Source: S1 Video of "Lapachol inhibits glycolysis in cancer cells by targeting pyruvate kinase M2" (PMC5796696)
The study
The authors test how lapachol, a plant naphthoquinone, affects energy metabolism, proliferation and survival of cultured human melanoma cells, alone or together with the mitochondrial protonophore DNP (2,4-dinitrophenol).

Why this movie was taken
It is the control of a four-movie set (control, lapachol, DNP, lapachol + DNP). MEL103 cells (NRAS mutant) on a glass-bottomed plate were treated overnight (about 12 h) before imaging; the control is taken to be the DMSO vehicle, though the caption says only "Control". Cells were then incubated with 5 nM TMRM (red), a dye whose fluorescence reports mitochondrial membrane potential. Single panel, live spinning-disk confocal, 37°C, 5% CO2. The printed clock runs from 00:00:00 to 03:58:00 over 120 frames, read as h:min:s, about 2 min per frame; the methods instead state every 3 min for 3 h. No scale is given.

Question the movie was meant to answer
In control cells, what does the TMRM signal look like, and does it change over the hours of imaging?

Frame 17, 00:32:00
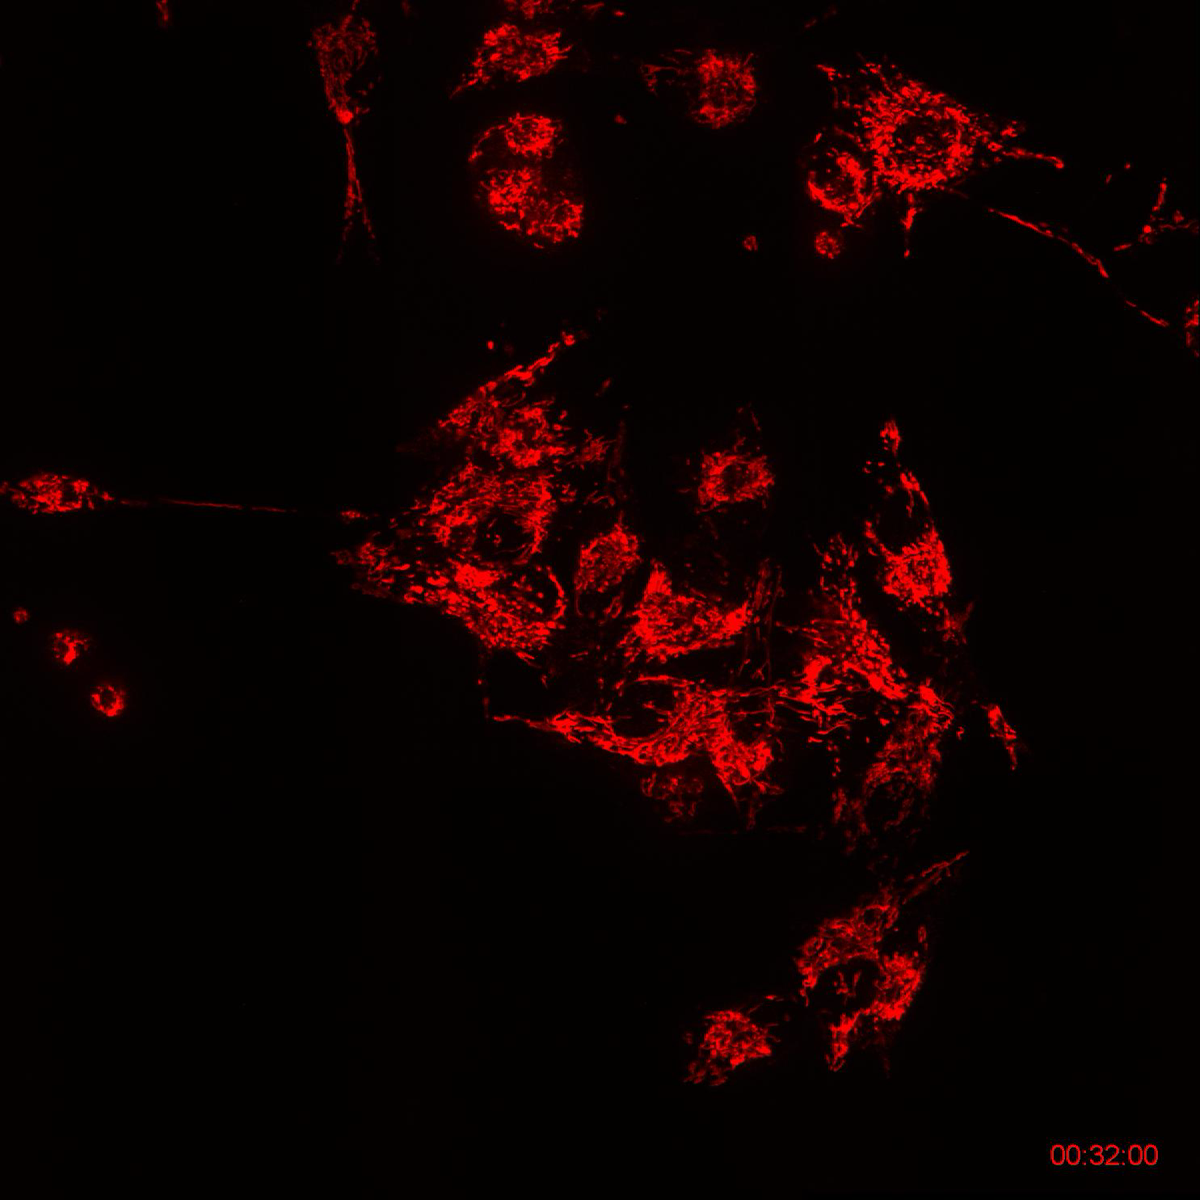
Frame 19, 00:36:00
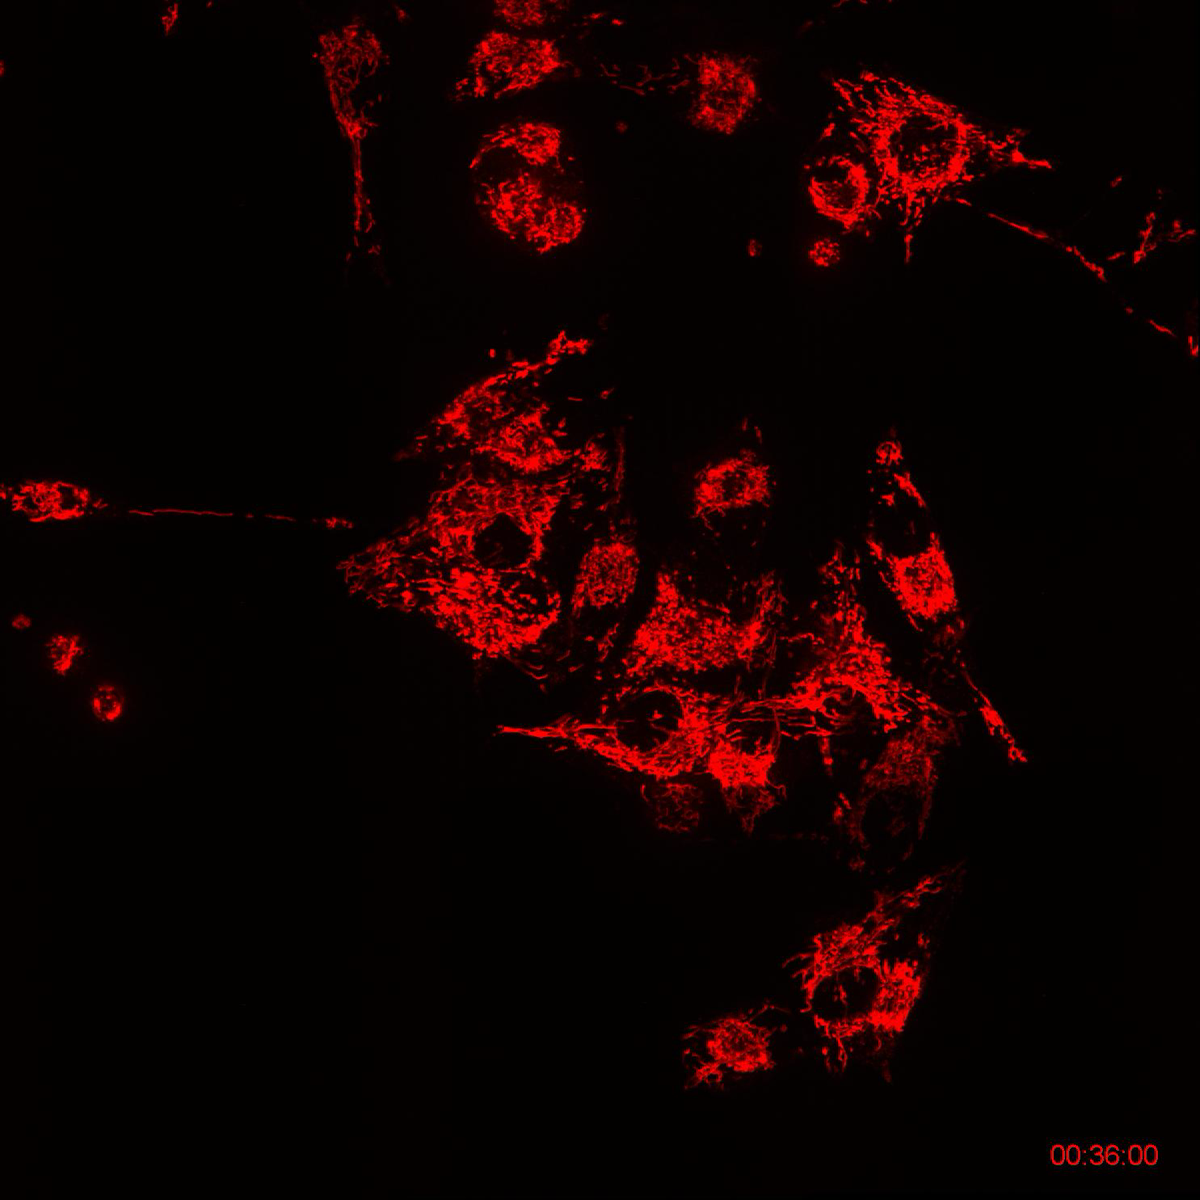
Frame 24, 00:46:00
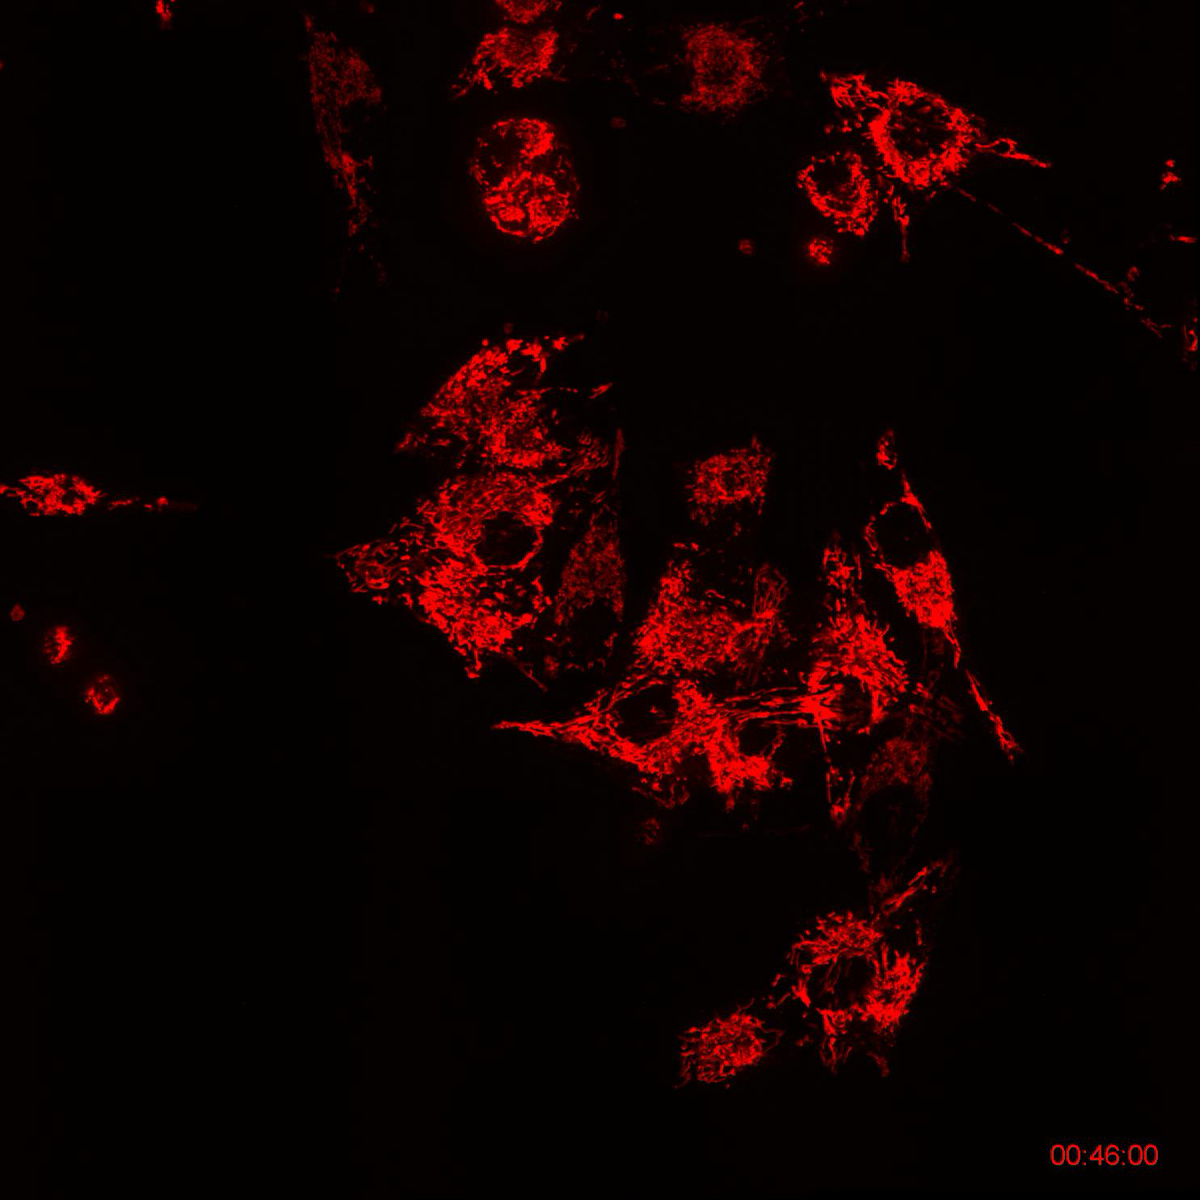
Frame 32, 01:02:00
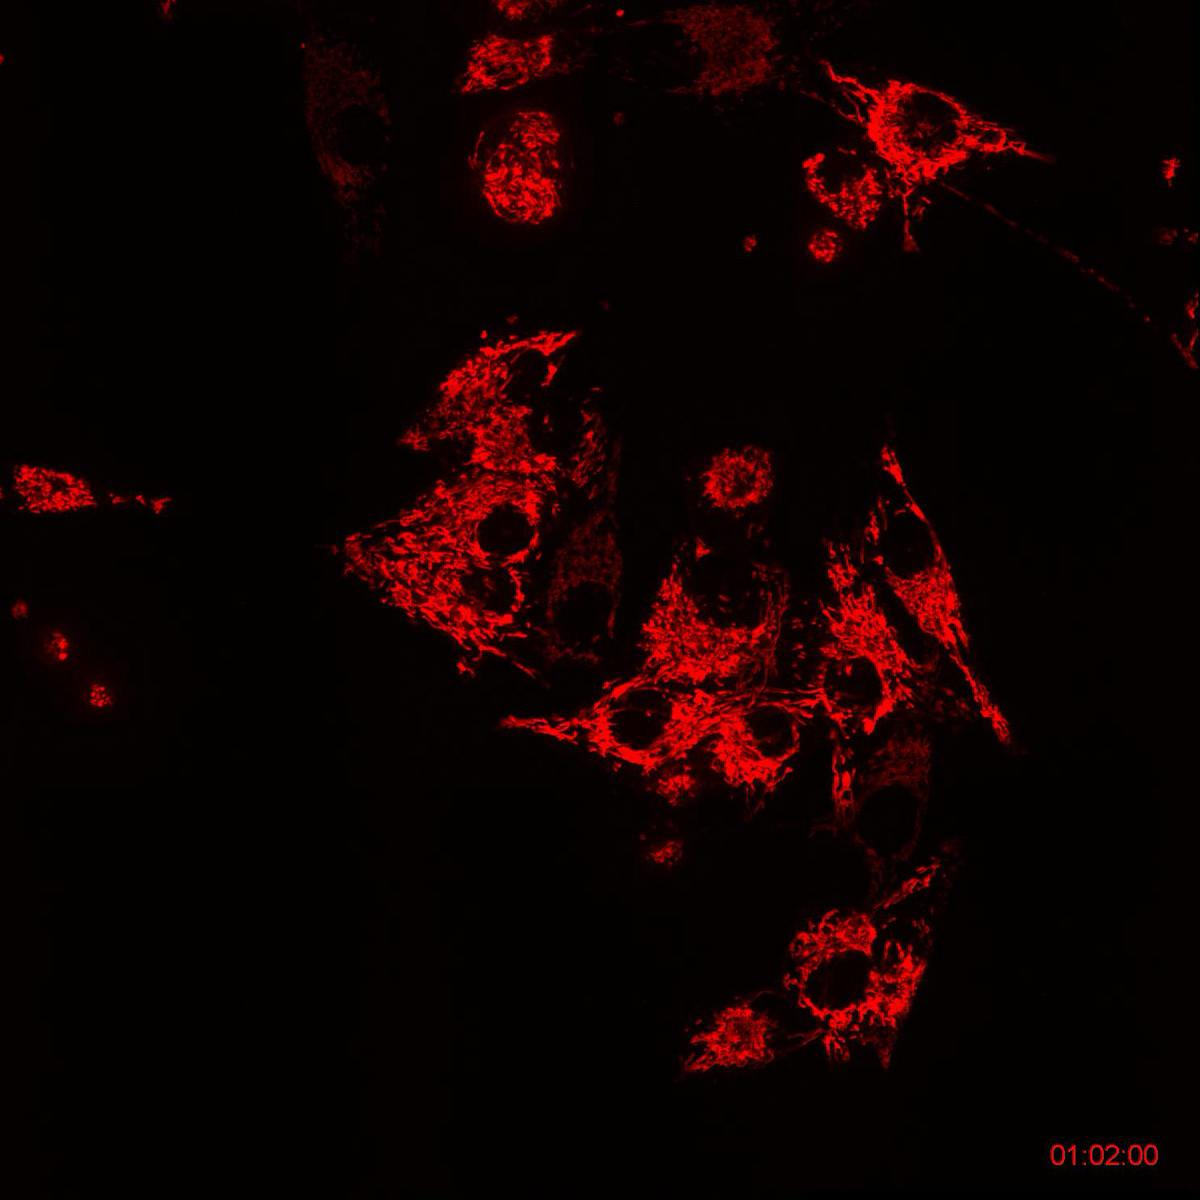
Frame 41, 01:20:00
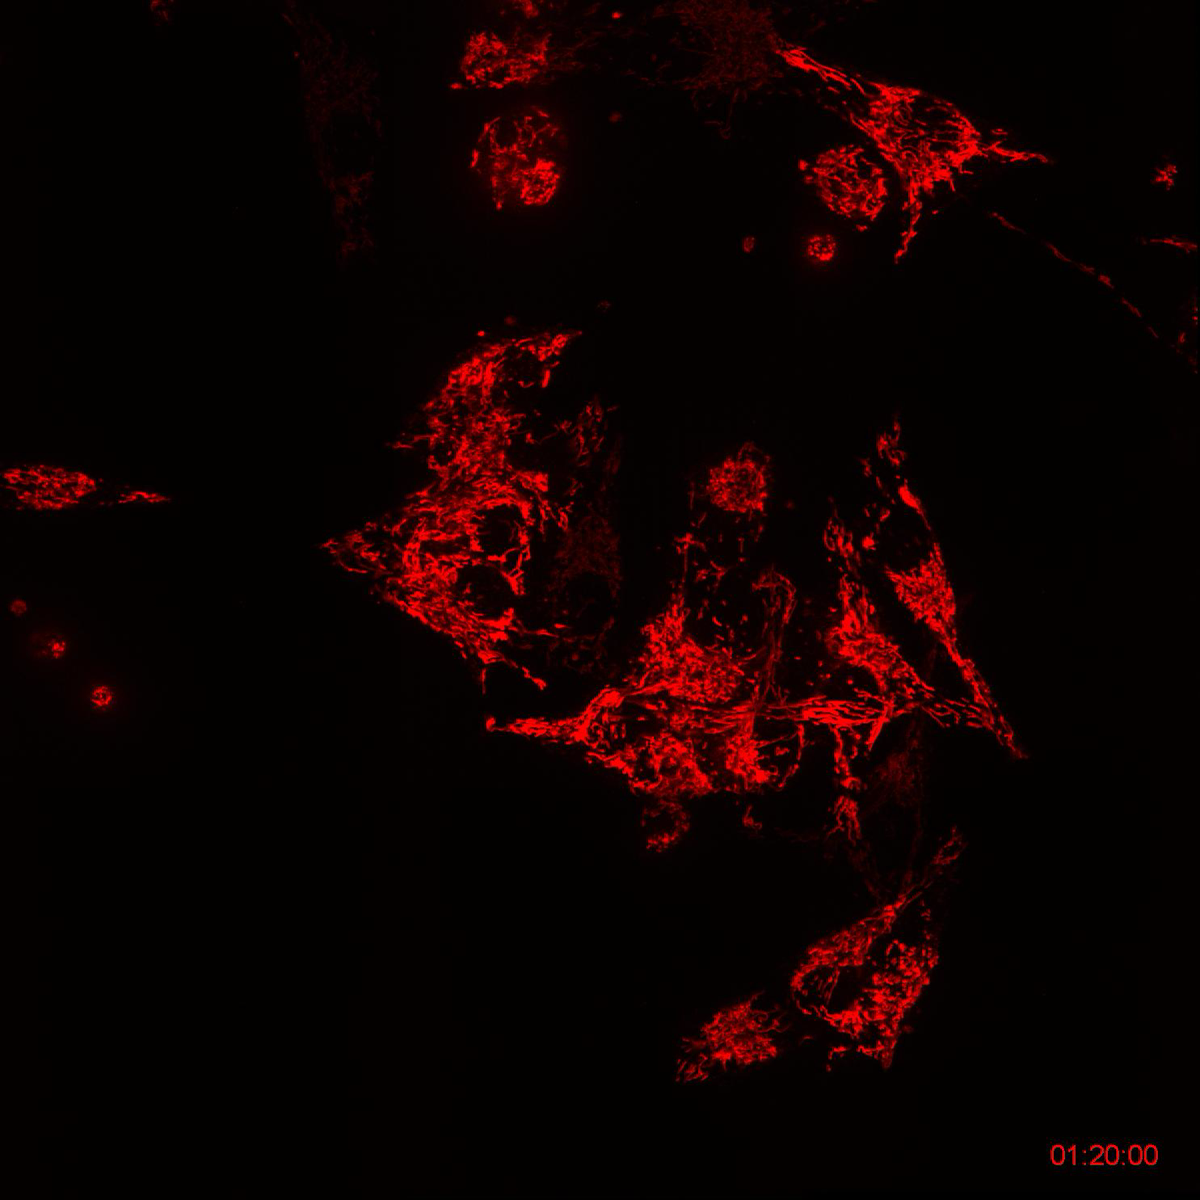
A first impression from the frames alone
A minority of untreated cells step down to a low, stable TMRM level while touching neighbours stay bright. Four cells that begin with readable TMRM fade over tens of minutes, one after another rather than together: lower-right from about 00:28, oval from about 00:40, upper-left from roughly the same time, top-edge mostly after 00:46. They then hold a dim but structured network for over two hours. Bleaching or focus should affect neighbours similarly, and a permeability transition would be abrupt and would not leave a tidy network. The plateau looks like a shift to a new dye equilibrium. Possible causes (inference) are lower mitochondrial voltage, plasma-membrane depolarisation, or switched-on dye efflux. A two-state control population would matter for reading the lapachol and DNP movies, because averaging would hide it.

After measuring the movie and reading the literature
A few untreated cells lose most mitochondrial dye
In one untreated melanoma culture, four of nine cells that were traced lost over four fifths of their mitochondrial-voltage dye signal within about two hours and then stayed dim but intact and moving, while the other five kept about half or more.

What could not be tested comes first: no z-stack, mitochondrial-mass marker, plasma-membrane voltage probe, pump inhibitor or lower-light control exists, so the cause is open.

TMRM collects in mitochondria in proportion to voltage. In this control movie, 4 of 9 traced cells faded strongly: upper-left, top-edge, oval and lower-right. By about two hours they had lost 81-88% of their signal; five bright references kept 49-104%. The faders' brightest mitochondria fell to half at 40-54 min. The first reader's observation holds, with changes: the falls are more bunched than 'one after another', the plateau creeps up, and upper-left and top-edge began dimmer than the references. The references spread from 0.49 to 1.04 and not every cell was traced, so a two-state population is not shown.

Is it optical? All four cells spread as they fade. Local contrast fell in two, and texture broadened slightly in oval and top-edge, so some defocus is possible. Against defocus as the whole answer, flat neighbours in the same plane stayed bright and sharp, upper-left kept its texture width, and its summed signal fell about 70% while its area changed by about a fifth. Bleaching alone fails: the field's bright-pixel median fell only from 129 to about 105. Saturation hides some loss in bright cells and so exaggerates the contrast, but two faders were practically unsaturated before falling.

I therefore favour real dye loss, at about 70%. The movie cannot say whether mitochondrial voltage, plasma-membrane voltage or efflux changed; my nuclear-signal test was uninformative. Slow dye exchange across the plasma membrane is established. Light or handling stress is the likeliest trigger, as an inference only.

One lapachol cell shows a similar five-fold fall, in a movie that also has a transient whole-field dip. DNP has dim cells from the start. The combination movie is dim throughout, so the paper's contrast between combination and control survives.

Fig 6B, the figure of this experiment, shows one still per condition, with a bright vehicle image and no traces; the passages read do not mention dim control cells. The nearest opened paper, on beta cells, already reports wide single-cell differences in both potentials, and voltage events in a subset of cancer cells are known. What remains is an unreported example in an untreated melanoma movie: a caution for reading single TMRM stills, not a demonstrated new cell state.

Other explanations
Flattening/defocus (about 20%): FOR, all four spread as they fade, contrast falls in two and texture broadens in two, single plane. AGAINST, flat bright neighbours remain sharp, field sharpness in bright pixels does not fall (0.22 to about 0.27), upper-left width unchanged (2.55, 1.96, then 2.1-2.3), and its integrated signal fell about 70%. Bleaching alone (under 5%): FOR, mild global decline, bright-pixel median 129 to about 105; AGAINST, loss is far greater in the four cells. Display clipping alone (under 5%): FOR, bright cells saturate early; AGAINST, upper-left and top-edge were 0 and 0.1% saturated before falling. It does exaggerate the contrast between groups. Permeability transition or death: AGAINST, slow fall, retained network, continued motility; not formally tested. Efflux pump as the way dye leaves (about 10%, within the 70%): FOR, ABC transporters occur in melanoma subsets (a check abstracts); AGAINST, it would have to switch on after full loading; no inhibitor test. Photostress is a candidate trigger of dye loss rather than a rival.

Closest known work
Nearest opened: PMC4942067 (passages): single beta cells differ widely in mitochondrial and plasma-membrane potential by non-quench TMRM, and the probe redistributes slowly. Same: single-cell TMRM heterogeneity and dye behaviour. Differs: glucose or drug stimulated, calibrated, continuous spread. PMC9652252 (passages): a subset of breast cancer cells shows spontaneous plasma-membrane voltage events; differs: up to seconds, mostly hyperpolarising. PMC7590175 (passages): sorted TMRM-high and TMRM-low cardiac progenitors; differs: static sorting. PMC10679866 (passages): ThT plus 405 nm light depolarises HeLa mitochondria; differs: other dye and light. PMC4999280 (passages): ABCB5 called an efflux transporter in melanoma; no TMRM in passages. PMC4244163, PMC9146742 (abstracts only): photo-induced pore events with TMRM. Left as new: only the example itself, hour-long TMRM loss in some cells of an untreated melanoma movie, cause unknown.

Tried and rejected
Nuclear signal to separate plasma-membrane from mitochondrial depolarisation: too close to the display offset. Normalised contrast as a focus test: it fell in faders, but is biased at low signal because background was not subtracted; autocorrelation width gave a mixed answer. Late synchronous recovery near 140 min: coincides with small whole-field changes around frames 62-73 and ROI overlap, not claimed. Lapachol bright-cell trace noisy (28-195) and two further lapachol traces failed at the frame edge or were not reached. Two-state claim: dropped, since references span 0.49-1.04 and not all cells were traced.

